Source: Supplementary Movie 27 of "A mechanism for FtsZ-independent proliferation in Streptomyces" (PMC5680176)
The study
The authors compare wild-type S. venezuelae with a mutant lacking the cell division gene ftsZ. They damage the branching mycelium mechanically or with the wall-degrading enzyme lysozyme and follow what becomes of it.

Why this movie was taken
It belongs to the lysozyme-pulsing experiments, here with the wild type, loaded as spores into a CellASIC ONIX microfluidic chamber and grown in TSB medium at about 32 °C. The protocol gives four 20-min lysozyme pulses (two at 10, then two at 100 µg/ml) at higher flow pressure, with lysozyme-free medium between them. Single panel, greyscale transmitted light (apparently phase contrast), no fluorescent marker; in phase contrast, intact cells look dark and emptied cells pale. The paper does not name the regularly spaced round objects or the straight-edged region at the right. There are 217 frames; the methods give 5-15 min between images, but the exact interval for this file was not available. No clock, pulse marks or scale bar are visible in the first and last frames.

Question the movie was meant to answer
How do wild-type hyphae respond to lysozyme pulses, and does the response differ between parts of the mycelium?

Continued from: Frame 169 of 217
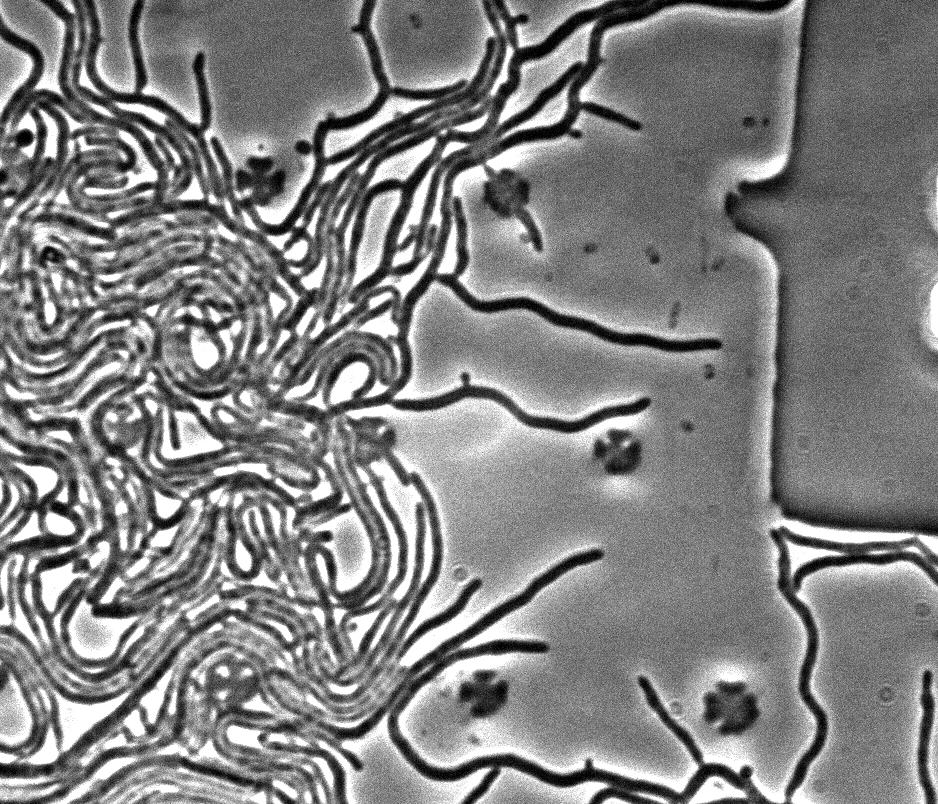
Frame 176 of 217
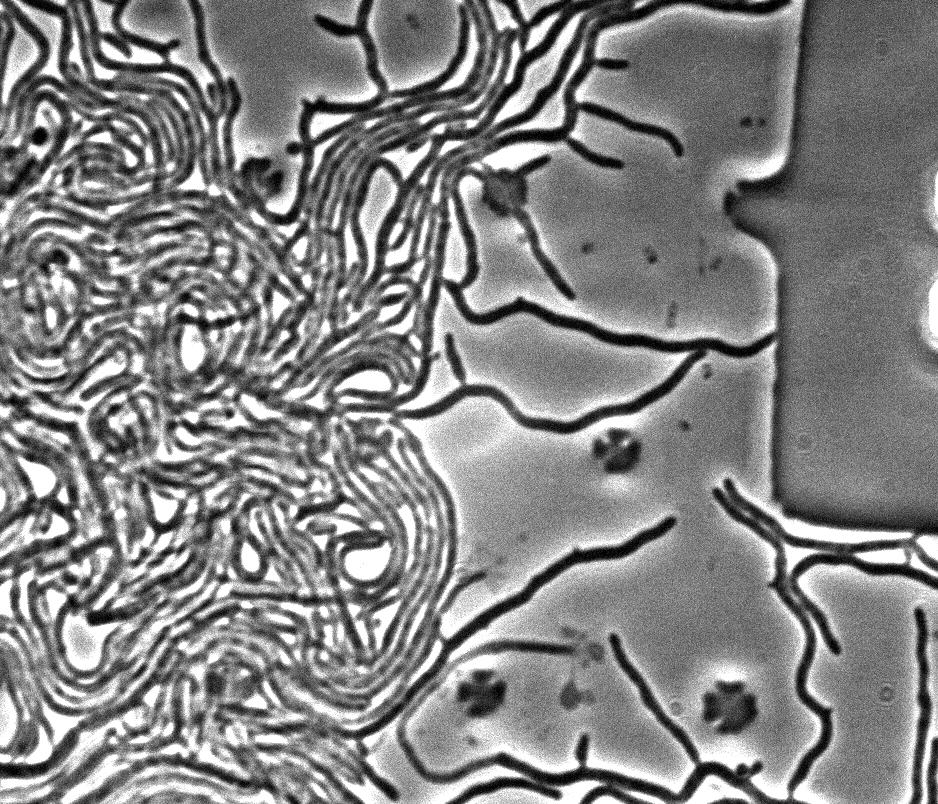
Two young hyphal tips rupture in the same frame at the mycelium's lower edge, while their neighbours keep growing. The rightward branch above the lower support advances until about frame 173, and at frame 174 granular material, probably cytoplasm, bursts from its tip. A shorter branch at the edge of the nearby bundle spills at frame 174 as well. At frame 176 the larger rupture also gives out a smooth, rounded body on a thin thread, probably a membrane-bound blob of cytoplasm squeezed out by turgor. Neither branch faced an obvious obstacle, so blockage cannot explain these losses. Spillage at the apex fits failure of the newest, least mature wall. Both branches stay dark for about two frames and only begin to pale at frame 176, together with the hypha curving around the support. The hypha's continuation stays dark, probably beyond a cross-wall.

The synchrony raises the possibility of an early lysozyme pulse, though local spontaneous lysis is still plausible because the adjacent long branch extends without pausing. Elsewhere, one rightward side branch reaches the chamber wall, the other meets it from below, and its flank bud becomes a branch. A second tip emerges from the upper right-hand support. Crowded hyphae keep packing into the remaining gaps without obvious leakage.

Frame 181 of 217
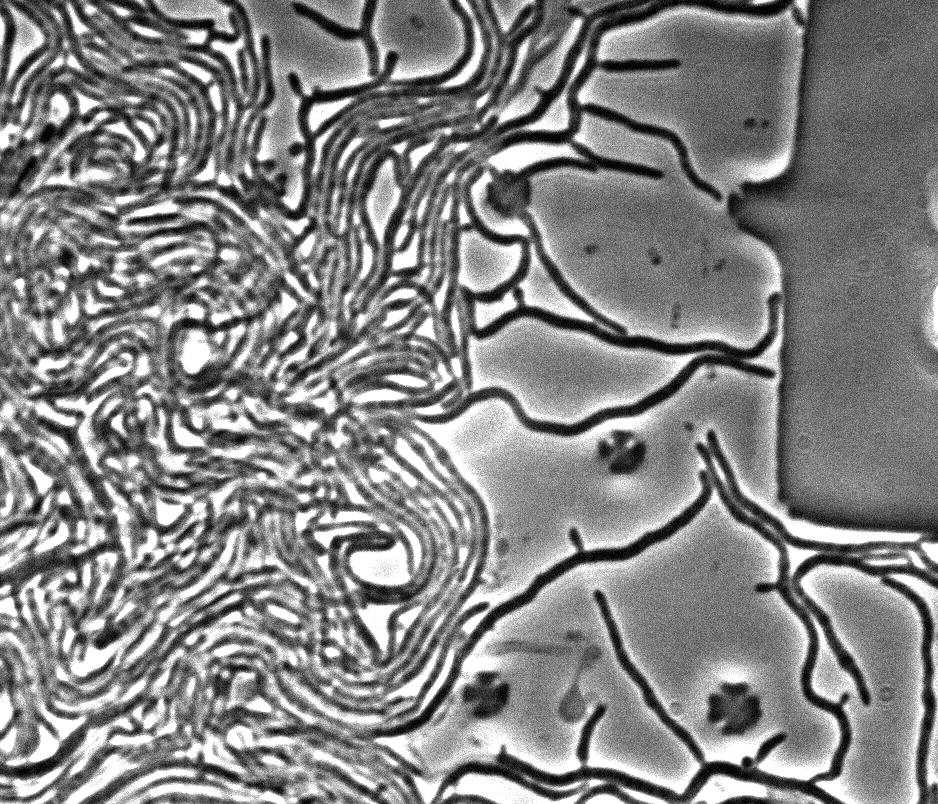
Lysis at the lower edge runs to completion and then stops at a sharp boundary, while the rest of the mycelium keeps growing. The ruptured branch and the stretch curving around the support become ghosts together by frame 177, so they probably formed one continuous compartment that drained through the broken tip. The continuation keeps its dark cytoplasm right up to the boundary, as expected if a cross-wall seals it. The surviving end gains a nub there by frame 181, probably a new growth zone. The rounded body below the ruptured tip swells into a teardrop about two hyphal widths across at frame 177, then shrinks slowly. It probably inflated while cytoplasm was still being pushed out and is now losing contents. The shorter ruptured branch also empties.

Other tips neither pause nor pale, so a strong, general lysozyme effect is unlikely. The tip beneath the upper right-hand support reaches another hypha and runs along it. At the chamber wall one tip turns upward, and the long lower branch meets hyphae from the chamber corner. New flank buds also appear.

The crowded hyphae push their outer bundle farther into open medium. The upper-left dark spot gives way to short dark streaks from about frame 179, favouring upright or overlapping hyphae over swelling.

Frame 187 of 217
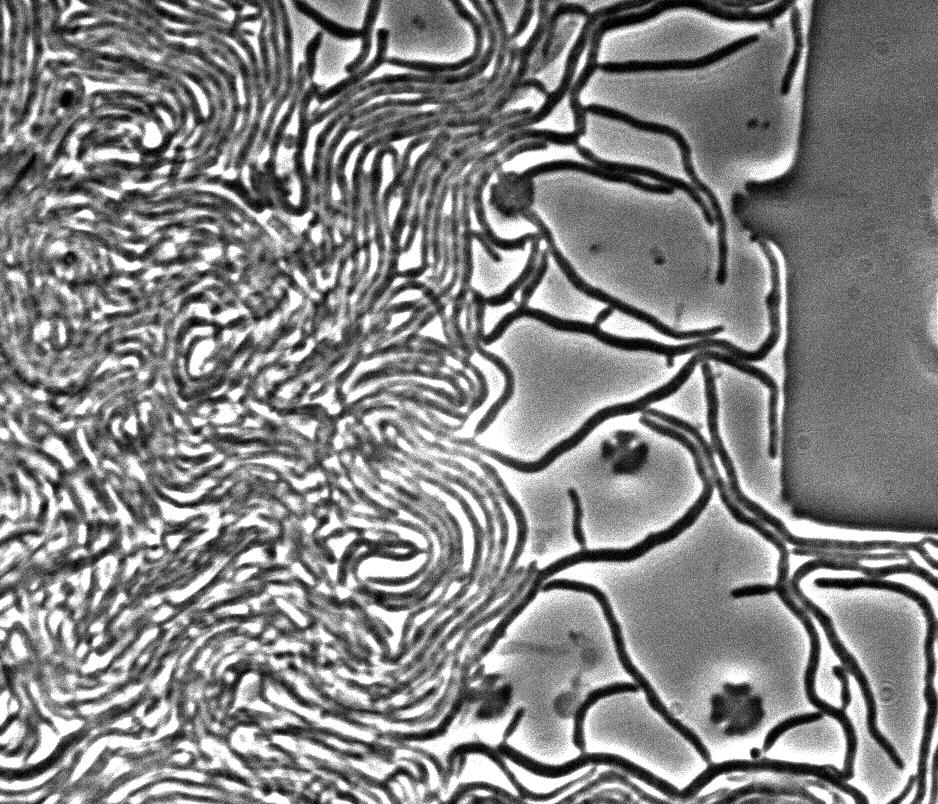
The mycelium outgrows its recent damage, with no clear new lysis. Lysis at the lower edge has spread no further: the ghosts stay as pale remnants while the nub near the break lengthens into a short branch. The dark cytoplasm beside the loss therefore still supports growth, as expected if a cross-wall holds. The rounded body expelled from the ruptured tip shrinks to about half its peak area by frame 185 and sends out nothing, so it shows no sign of surviving as a wall-less cell. A new branch from the hypha below grows up past it.

At the open margin, tips are filling the gaps. Of the hyphae from the chamber corner, one extends up to the middle side branch, while the long lower branch turns alongside the other toward a support. Another tip reaches the outer bundle by about frame 186. Tips at the chamber wall follow it in opposite directions. These steady advances argue against an effective lysozyme pulse. Such contacts need not mean fusion.

In the crowded region, the bundle bulges outward and reaches the lower support while the hairpin pocket narrows, so continued growth probably squeezes inward too. A dark spot returns at upper left from about frame 183, leaving its cause uncertain.

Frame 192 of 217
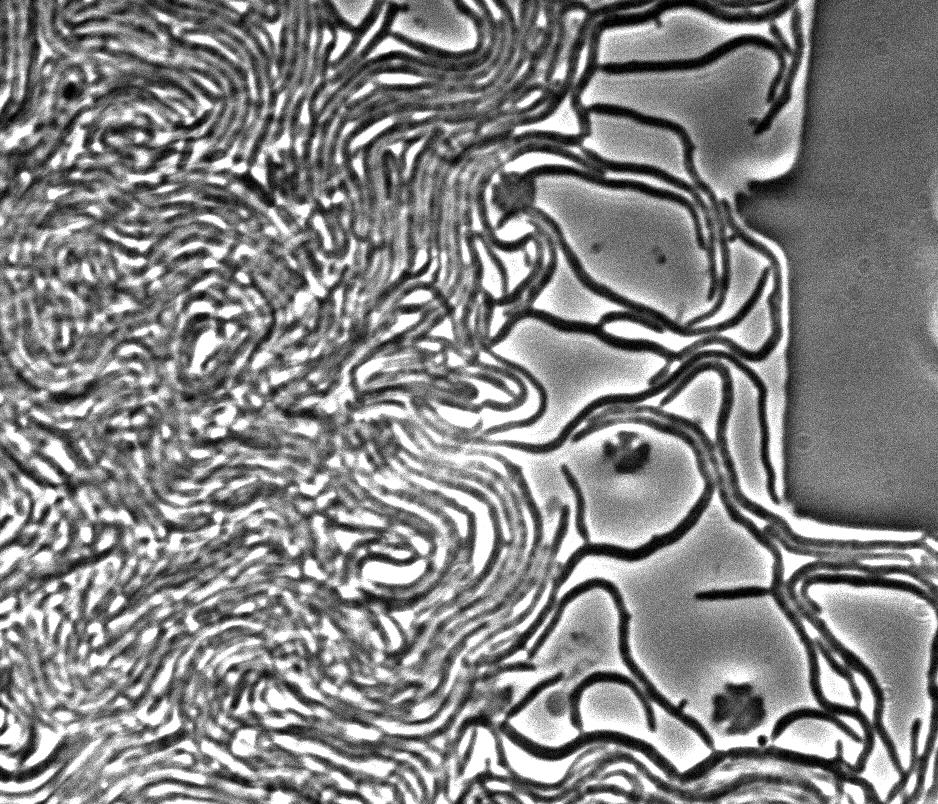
The mycelium keeps filling its remaining space from many tips at once, with no general pause or paling to mark an effective lysozyme pulse. Next to the lysed branch, the nub first seen at frame 181 is now a robust dark branch growing past the ghost, so the compartment beside the break still builds wall normally. Two dark tips also emerge from the outer bundle around frames 188–189 and run along its flank in opposite directions, showing that the packed hyphae still supply active growth zones.

At the open margin, the upper branch meets the wall-following hypha and turns downward, and a tip growing up from the chamber wall joins the middle side branches.

The crowded interior yields mechanically: the folded loops above the bundle are driven outward as a hairpin, probably by growth behind them. Within the bundle, one hypha looks broad and grey at frame 188, and a gap opens there by frame 189. A single compartment may have emptied, but shifting or overlap could look the same, and the neighbours stay intact.

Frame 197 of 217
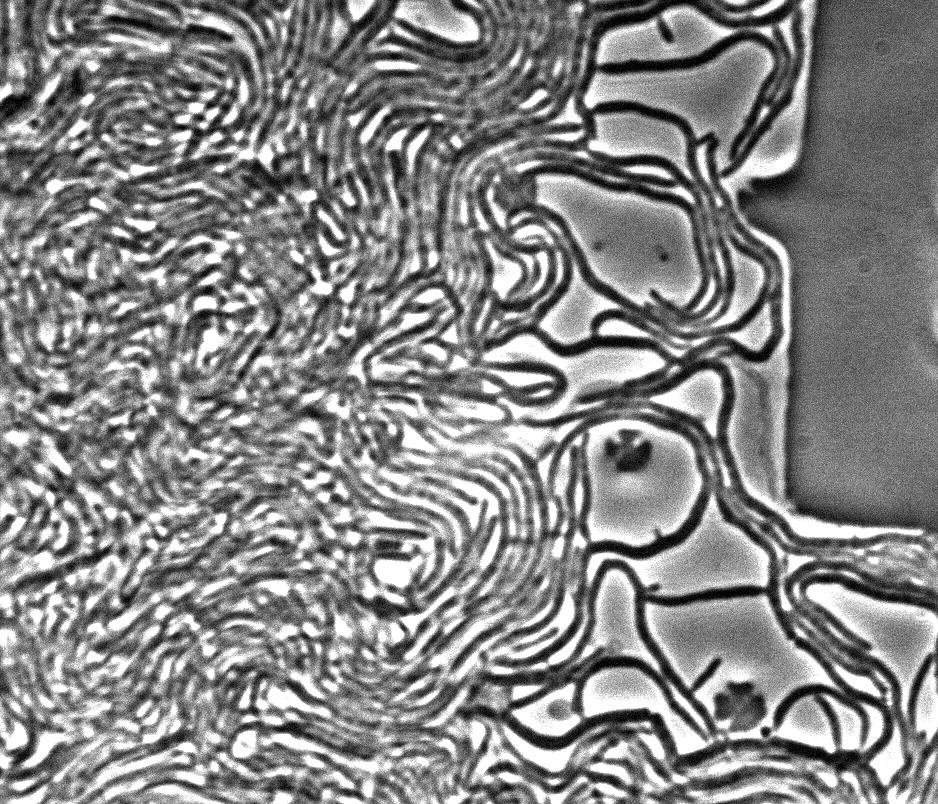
One long hypha at the open margin empties while growth continues around it. This is the lower of the two rightward side branches, which passes above the central support, crosses the upper side branch and then follows the chamber wall toward the corner. Its wall-following end is dark at frame 192 but pale along its length at frame 193, and only a faint ghost by frame 197. Its stretch above the central support greys at the same frame. The part between looks dark, but there another hypha's tip is growing over it, so the two pale stretches probably belong to one compartment rather than failing separately. Neighbouring hyphae stay dark.

The cause remains open. The tip had just reached the corner, but no spill is visible to locate the rupture. An early or weak pulse could explain the loss, yet neighbouring tips do not pause. The straight branch below the central support advances steadily, meets another hypha by frame 196 and bends along it, while a nub beside the lower support lengthens into a branch. A new nub also appears beneath the central support.

The outer bundle is pushed into the space beside the central support and over the earlier spill site, and the hairpin moves outward, consistent with growth pressure from the crowded interior.

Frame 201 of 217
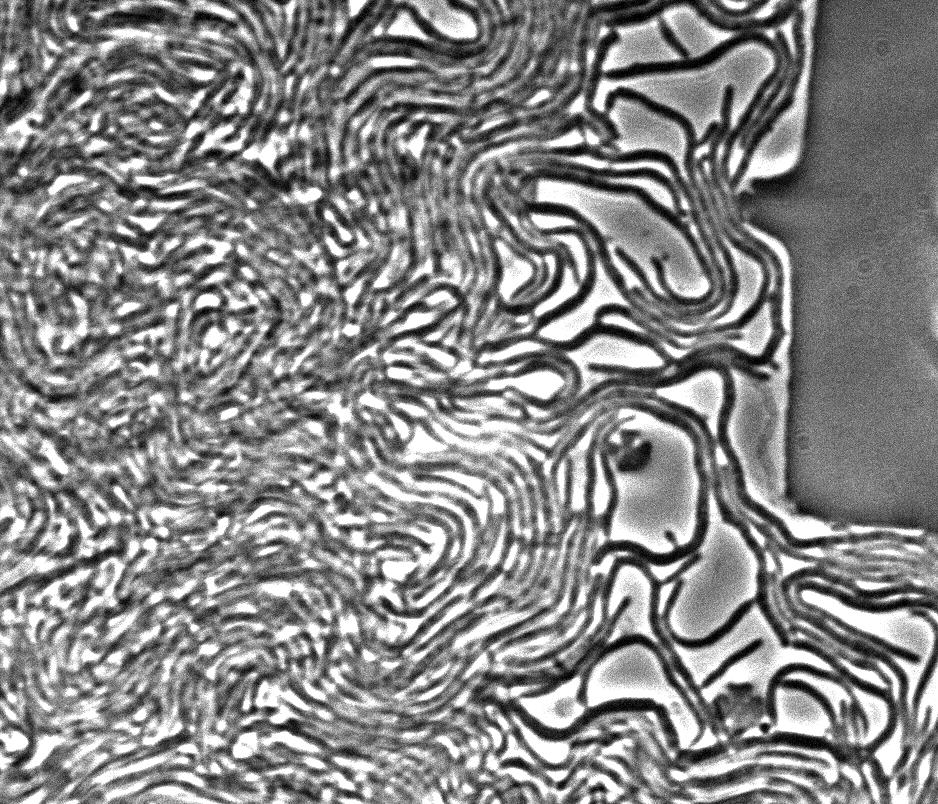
The mycelium keeps adding wall at its tips without clear new lysis, and the recent loss has not spread. Beside the greyed stretch above the central support, a dark tip now extends toward the crowded interior, and another emerges toward the chamber wall by frames 200–201, next to the ghost branch there. Both come out of the knot where several living hyphae cross the emptied one. They show that growth resumes over the dead hypha, but not that a compartment bordering it supplied them.

Below the central support, the branch that met its neighbour turns its tip up along it while its once straight shaft bows into a U. The neighbour is pushed outward at the same time, so tip extension and compression from the interior probably combine to buckle it. A nub on that neighbour grows steadily to the arc around the support, and the branch by the lower support also lengthens without pausing. The nub beneath the central support barely extends, so branches differ in vigour.

The interior bundle now presses against the central support, and the pocket above narrows. This sustained growth again argues against an effective pulse.

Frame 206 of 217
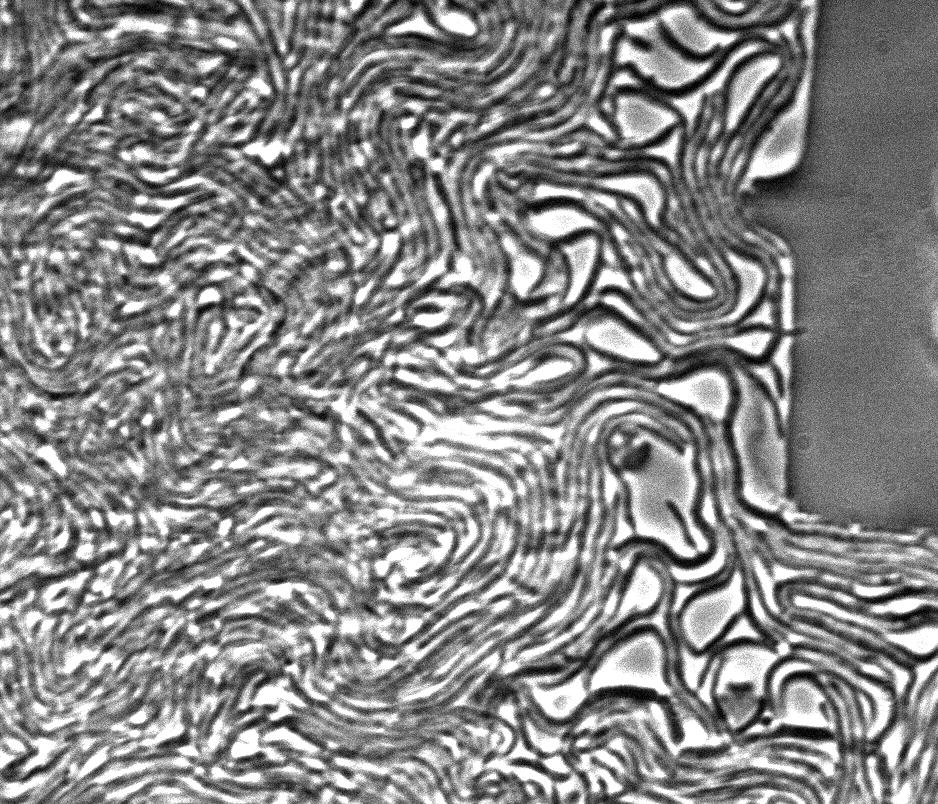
The mycelium keeps extending into its last gaps while the crowded interior squeezes them shut, still without a general pause or paling to mark an effective pulse. The nub beneath the central support lengthens steadily into a slender branch, so my earlier remark that it lacked vigour was premature; new branches may simply start slowly. A second tip emerges above the same support and follows the inside of the arch. Beside the chamber wall, a tip grows down past the ghost branch, again showing living cytoplasm next to a dead stretch. From about frame 204 another tip crosses the wall's edge, probably squeezing beneath it.

The U-shaped branch is compressed and its pocket shrinks as hyphae close in around it, and the hairpin narrows too. The branch by the lower support bends into an arc around it. A stretch of the folded loops left of the hairpin turns grey by frame 206, possibly a local lysis, though overlap could look similar. A straight, very dark segment appearing in the interior at about frame 205 is probably a hypha displaced by this packing.

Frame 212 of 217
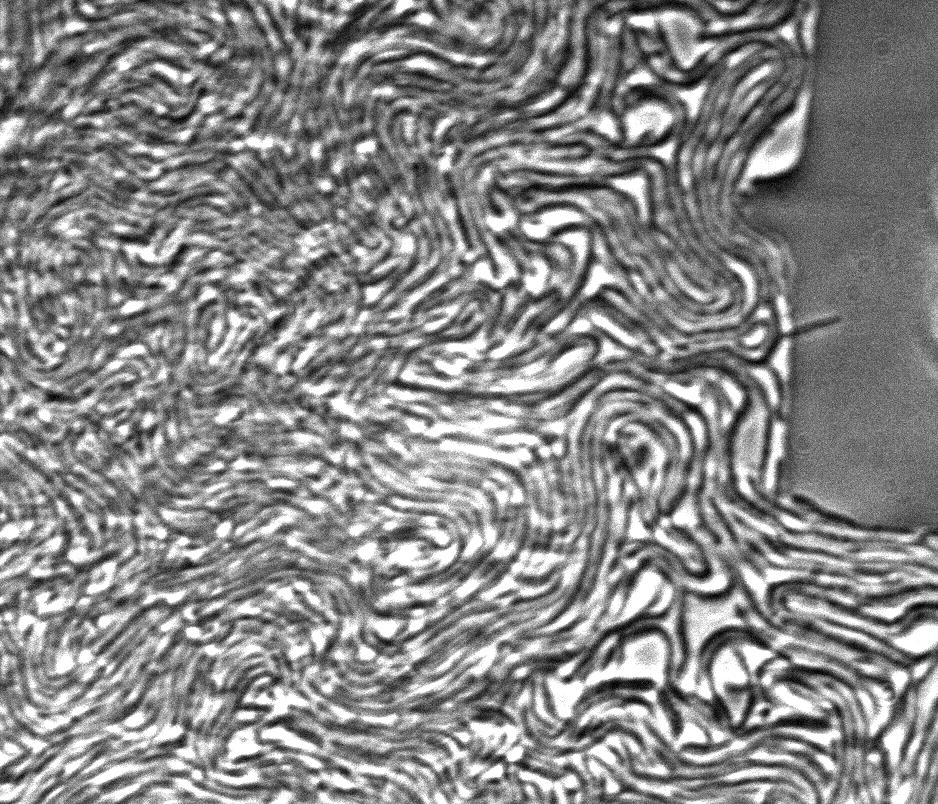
The mycelium closes most of its last gaps through tip growth and compression, without the synchronous pause or paling expected from an effective pulse. Around the central support, hyphae coil inward from the arch and the U-shaped branch folds up, so the open pocket is nearly gone by frame 210. A nub above and to the right of the arch becomes a tip by frame 209 and helps fill the gap there. Hyphae look softer from about frame 210, probably through focus change or stacking rather than general lysis, since they keep their outlines and continue to advance.

One probable local loss occurs below the U around frame 208: the hypha closing the lower right of that pocket pales, while the one on its left stays dark. This again fits failure of a single compartment.

The tip beneath the chamber wall advances steadily, straight where nothing crowds it, and another hypha slips over the wall's lower edge. This supports crowding, rather than tip growth itself, as the cause of the folding.

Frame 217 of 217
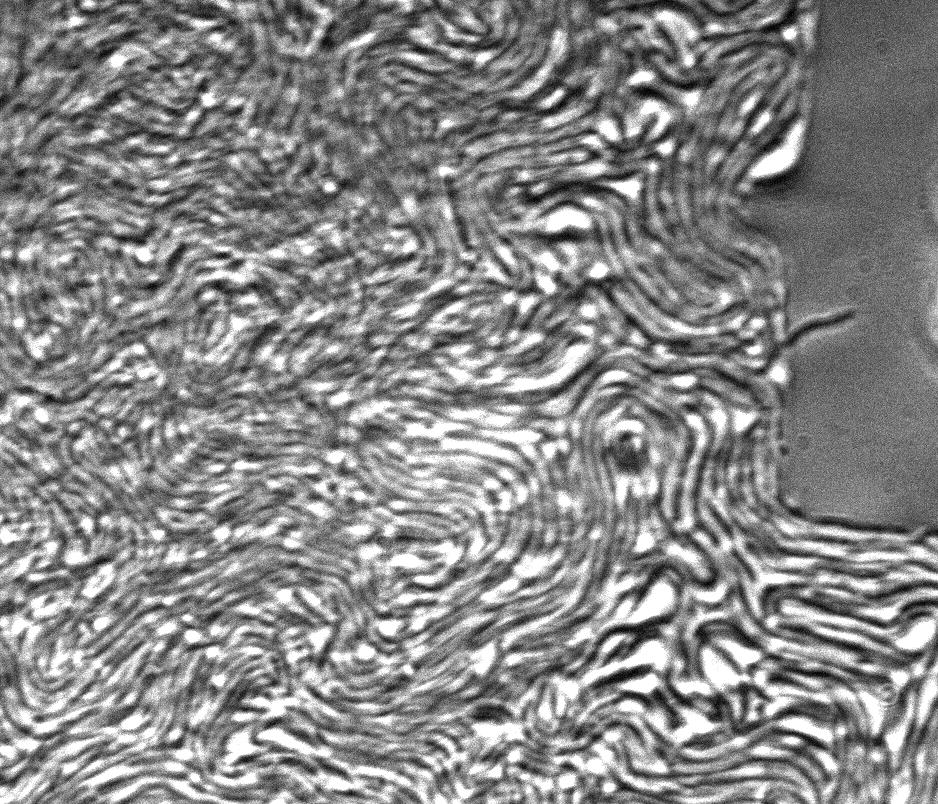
The wild-type mycelium ends the movie still growing and almost fully packed, with no general lysis. Hyphae from the arch are pressed against the chamber wall, closing the pocket beside it by about frame 215, and the gap below the folded U nearly disappears. The tip beneath the wall keeps extending, but its shaft bends as the crowd displaces its base, probably because the part under the wall is held in place. Hyphae along the wall's lower edge pack into parallel rows.

Contrast softens further inside, and the coil around the central support gains a compact dark core. Stacking or focus change remains likelier than emptying, since hyphae at the resolvable edge stay dark, but interior losses could be hidden.

Overall, the clear losses were scattered and local, often at young branches, with living hyphae regrowing beside them. That fits protection by cross-walls, but without a recognizable pulse response it cannot establish regional lysozyme sensitivity.

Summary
*Streptomyces venezuelae* grows by adding wall at hyphal tips and multiplies those tips by branching; in other work, cross-walls divide its hyphae into compartments (PMC8748795). No interval is given for this file, but at the same magnification its tips cover about the same distance per frame as unstressed tips in the study's 5-min continuous-lysozyme movie, so the interval is probably 5 min and the movie about 18 h. A 20-min pulse would then span about four frames. Spores stayed ungerminated for the first 40 or so frames, and many slowly faded. One put out a tube by about frame 47 and a second from its opposite end by frame 56. Branches arose near the old spore body from about frame 92, then farther out, while hyphae from other germlings joined in. One branch ruptured around frame 120, two lower-left hyphae at 132–134, another branch at 138, two tips at frame 174, and one long hypha emptied at 193. Bordering hyphae stayed dark and several regrew, probably sealed by cross-walls. From about frame 118 hyphae buckled, then coiled and packed together. By frame 217 they nearly filled the open chamber, with one tip growing beneath its wall.

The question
The movie answers this only partly. No pulse is marked, and tracked tips in open medium kept a nearly steady pace, without general paling, pause or recovery. In the study's continuous-lysozyme movie, wild-type tips slow markedly, swell and then pale; nothing so widespread occurs here. The pulses may have been tolerated, fallen outside this file, or acted too weakly to see. Two losses at once (frames 132 and 174) leave a pulse possible at those times, although neighbours did not pause.

Parts of the mycelium did differ in how they failed. Where a rupture could be located (frames 121, 132, 138 and two at 174), material appeared at a hyphal tip two to six frames before the hypha paled. Emptying then sometimes ran back into the parent and ended at a sharp boundary. Tips therefore seem the weak points and compartments set the extent of loss. Whether lysozyme caused this is not established, and losses in the packed interior would be hidden.

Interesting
First, dark branches arose beside dead stretches: from the hypha next to two lower-left ghosts (from about frame 134), along a ghost's own path (frame 146) and from a nub at a break (frames 181–192). Lysis may promote branching nearby, perhaps by placing DivIVA at the new end; normally, most branch sites come from foci split off growing tips (PMC3297577). The regrowth is clear, but a causal link is uncertain. Laser-ablating single compartments in a DivIVA-reporter strain and comparing branching with intact hyphae would test it.

Second, some tips burst without an obvious obstacle while neighbours extended (frame 174). One expelled a rounded body on a thread, which swelled until frame 177 and then shrank without growing. Wall synthesis may occasionally fall behind turgor. I am fairly sure of apical failure but not of its cause. Pulse-free controls, wall-synthesis and membrane labels, and osmotic shifts could separate spontaneous failure from lysozyme.

Third, confined hyphae buckled, coiled and squeezed shut pockets, while the tip beneath the wall stayed straight until its base was displaced. Growth-generated compression is likely; whether it alters branching or survival is unknown. Chambers of different size or stiffness, with membrane and cross-wall markers, could show this.

